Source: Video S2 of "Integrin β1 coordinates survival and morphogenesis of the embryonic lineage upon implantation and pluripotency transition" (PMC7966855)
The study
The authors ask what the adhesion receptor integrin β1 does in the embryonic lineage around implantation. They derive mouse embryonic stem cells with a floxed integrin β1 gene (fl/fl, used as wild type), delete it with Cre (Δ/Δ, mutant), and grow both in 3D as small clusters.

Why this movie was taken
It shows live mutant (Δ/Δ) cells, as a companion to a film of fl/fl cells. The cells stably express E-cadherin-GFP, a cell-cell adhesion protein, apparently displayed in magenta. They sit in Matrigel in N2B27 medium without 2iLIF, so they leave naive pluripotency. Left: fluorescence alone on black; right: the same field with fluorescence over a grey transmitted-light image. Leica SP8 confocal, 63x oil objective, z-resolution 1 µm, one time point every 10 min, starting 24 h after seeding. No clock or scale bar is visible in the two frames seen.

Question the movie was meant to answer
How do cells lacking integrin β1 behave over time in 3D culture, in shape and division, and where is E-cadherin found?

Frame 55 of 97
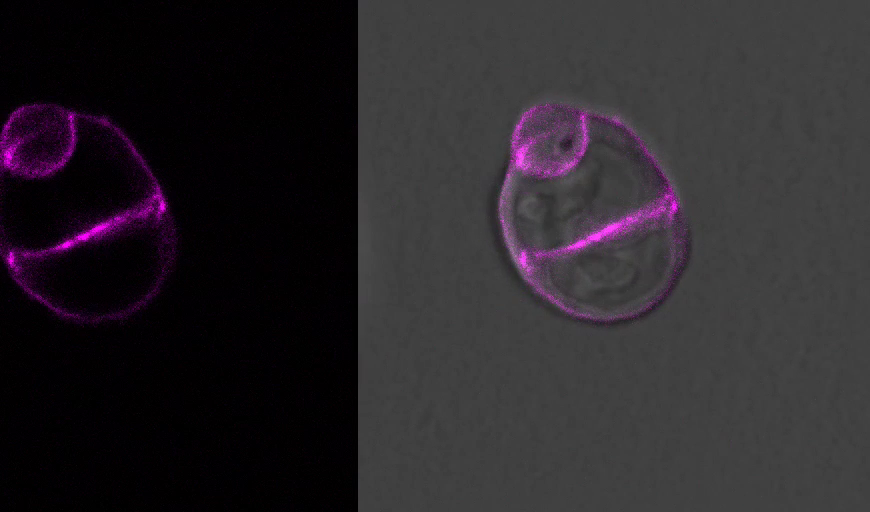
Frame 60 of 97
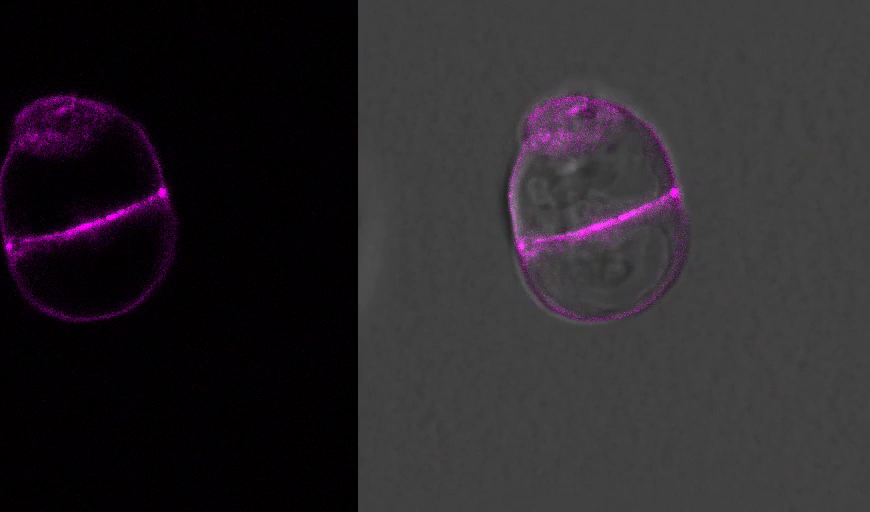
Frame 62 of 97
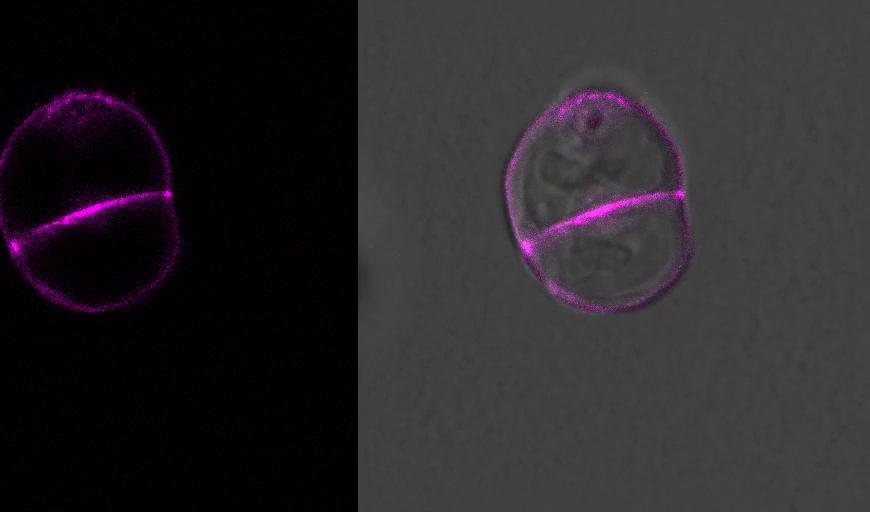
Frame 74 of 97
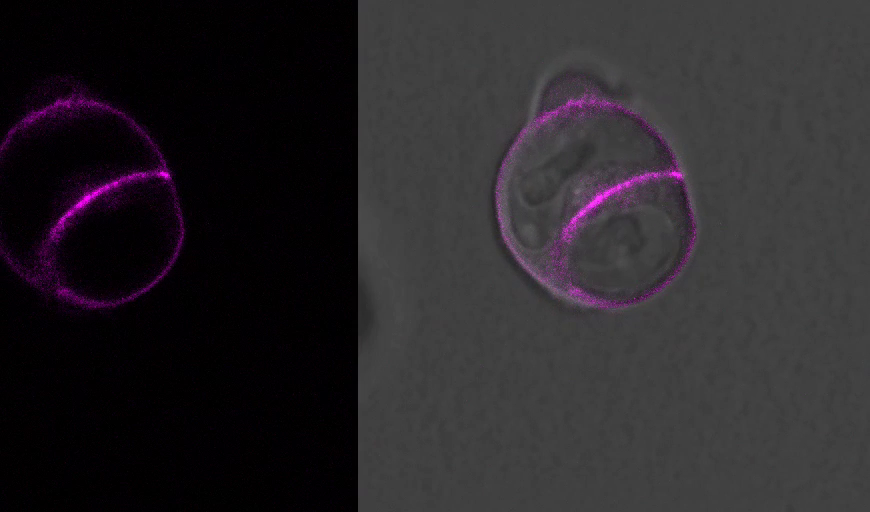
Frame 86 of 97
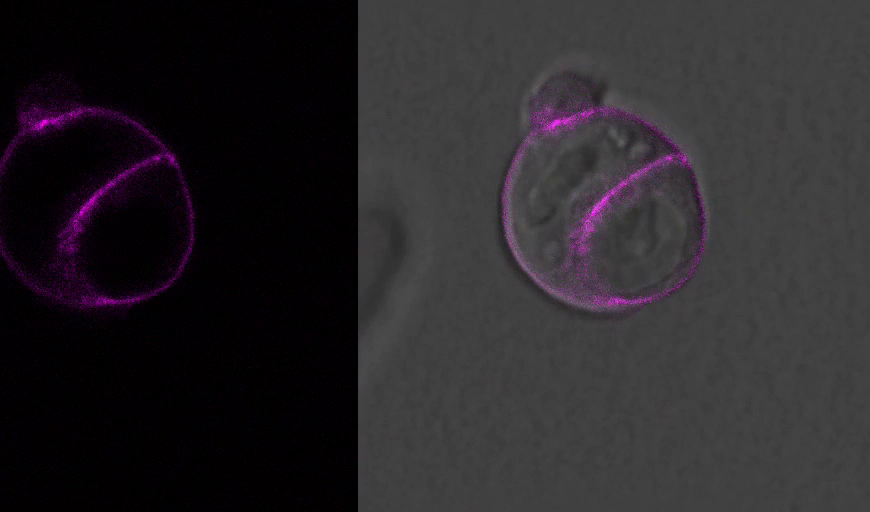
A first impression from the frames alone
E-cadherin gathers midway along the contact with a nearly mirror-image cytoplasmic haze that later becomes lopsided. Frames: from about frame 54 the contact is brightest midway. In frames 67-74 a diffuse cloud lies on both sides of that stretch even though the line is sharp, and from about frame 78 it is stronger in the upper cell. A single tilted sheet readily explains one-sided haze, but less readily a cloud on both sides of a sharp line. Inference: trafficking may converge on the same contact site from both cells, as in apical membrane initiation. If so, cell-cell adhesion could mark a prospective apical site without integrin β1 and without a division in view, while lumen opening fails. Midway enrichment also occurs in the fl/fl film, so the possible novelty is the paired haze and its later asymmetry.

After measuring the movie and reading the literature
E-cadherin haze at contact likely ordinary polarity
In one pair of stem cells lacking integrin β1, a faint E-cadherin cloud lies beside the middle of the cell-cell contact; in the upper cell it is probably the internal membrane pool that is known to face such contacts, in the lower cell optical blur cannot be excluded, and the source paper's own figure shows similar clouds in mutant and normal cells.

What cannot be settled comes first. The film is one optical section of one mutant doublet without a nuclear, Golgi or uniform membrane marker, so what the haze is made of is inferred. The test for optical spill, run again for both cells, was passed by the upper cell only.

What is seen: E-cadherin signal beside mid-contact exceeds three times the deep signal on both sides in 34 of 35 frames. In the upper cell it is a local cloud, higher than at both flanks in 31 of 35 frames and, divided by line brightness, in 7 of 8 frames of 67-74. In the lower cell the corrected value peaks mid-contact in 2 of 35. The mid line is no broader than its flanks, which speaks against simple tilt there, but lower-cell blur remains open. The upper haze also rises and falls with line brightness late in the film (r 0.83-0.92), which spill would predict as well.

The first reader's time story needs correction. The lower side is stronger before frame 67, the sides are equal in 67-74, the upper is stronger in 8 of 8 frames of 75-82, then in 3 of 6. The maxima are offset by about 16% of contact length. I first thought that a shift of section made it lopsided; the step at 74/75 is not an unusual image change, and asymmetry steps do not clearly track image change (p=0.13 and 0.08). The cause is open.

The normal film shows two-sided haze in 34 of 34 frames, lower side stronger in all 34, but it too fails the line correction (6 of 34 on each side). Neither haze nor lopsidedness is specific to the mutant.

The likely biology is ordinary. Doublets turn Golgi and centrosome toward the contact centre, and E-cadherin passing through that cytoplasm would make a cloud. Fig. 3C shows such clouds with nuclei stained: paired in the one normal doublet, mainly one-sided in the one mutant doublet. Golgi lies there in both genotypes, and the text says PAR3, Golgi and centrosomes reach the site without integrin β1 at 24 h. Liang et al. showed that E-cadherin places the site without division or matrix signalling. The apical-site background is therefore known; convergent trafficking and any link with lumen failure are untested here.

Left as new is the time course of a cloud the paper pictures, and a mid-contact line excess (30 of 35 mutant frames, 26 of 34 normal) that differs from Liang's equal levels but is uncorrected for tilt. I rate both low.

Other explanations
(a) Curved or out-of-focus contact, plus spill from a bright line. Upper cell, 67-74: about 20% as sole cause. Lower cell: about 45%. For: lower haze per line brightness is highest at the right flank (0.165 vs 0.131 mid); ends of the contact visibly smear; fl/fl haze tracks the line. Against: mid line not broadened; upper haze at mid is 0.13 of the line vs 0.08 and 0.06 at flanks.
(b) Directed trafficking converging on an apical site, with meaningful asymmetry: about 5-7%. For: PAR3, Golgi and centrosomes point there in Δ/Δ. Against or untested: no vesicle movement can be followed at 10 min; asymmetry changes sign more than once; the normal doublet is lopsided as well.
(c) Real redistribution within one cell, for example nucleus or cell rotation pushing the cytoplasmic pocket aside: about 35% for the asymmetry. For: a large round nucleus-like body lies under the contact in the lower cell around 72-84 (by eye). No marker to test it.

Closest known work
PMC7966855 (source, opened): same cells; polarity in Δ/Δ reported and the cloud pictured in Fig. 3C. Left as new: only its time course.
PMC9753465 (Liang 2022, EMBO J; opened), nearest other paper: in mESC doublets Golgi and centrosomes sit at the contact centre without division, and E-cadherin places the apical initiation site without division or ECM signalling. This already makes the 'adhesion marks the apical site' claim. Differences: wild-type cells in agarose or division-blocked, not Δ/Δ; equal E-cadherin-eGFP at centre and sides (only less mobile at centre), while here the mid line is brighter in 30 of 35 mutant and 26 of 34 fl/fl frames (one doublet each).
PMC7199855 (opened): E-cadherin export via Rab8/10/11 routes in HeLa; shows that an internal pool is expected, not this setting.
Searches 19, 20, 23-25 gave nothing closer (titles and abstracts only).

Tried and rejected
A check failed (missing module), rerun as a check. Fixed mid windows blurred the asymmetry, so columns were re-centred. WITHDRAWN after checking: my general rejection of line glare (it holds for the upper cell only) and my section-shift explanation of the lopsidedness. Peak positions after frame 83 are unreliable because the left end smears. Fl/fl frames before 24 were left out because the lower cell is out of plane. Rejected: saturation and splice.

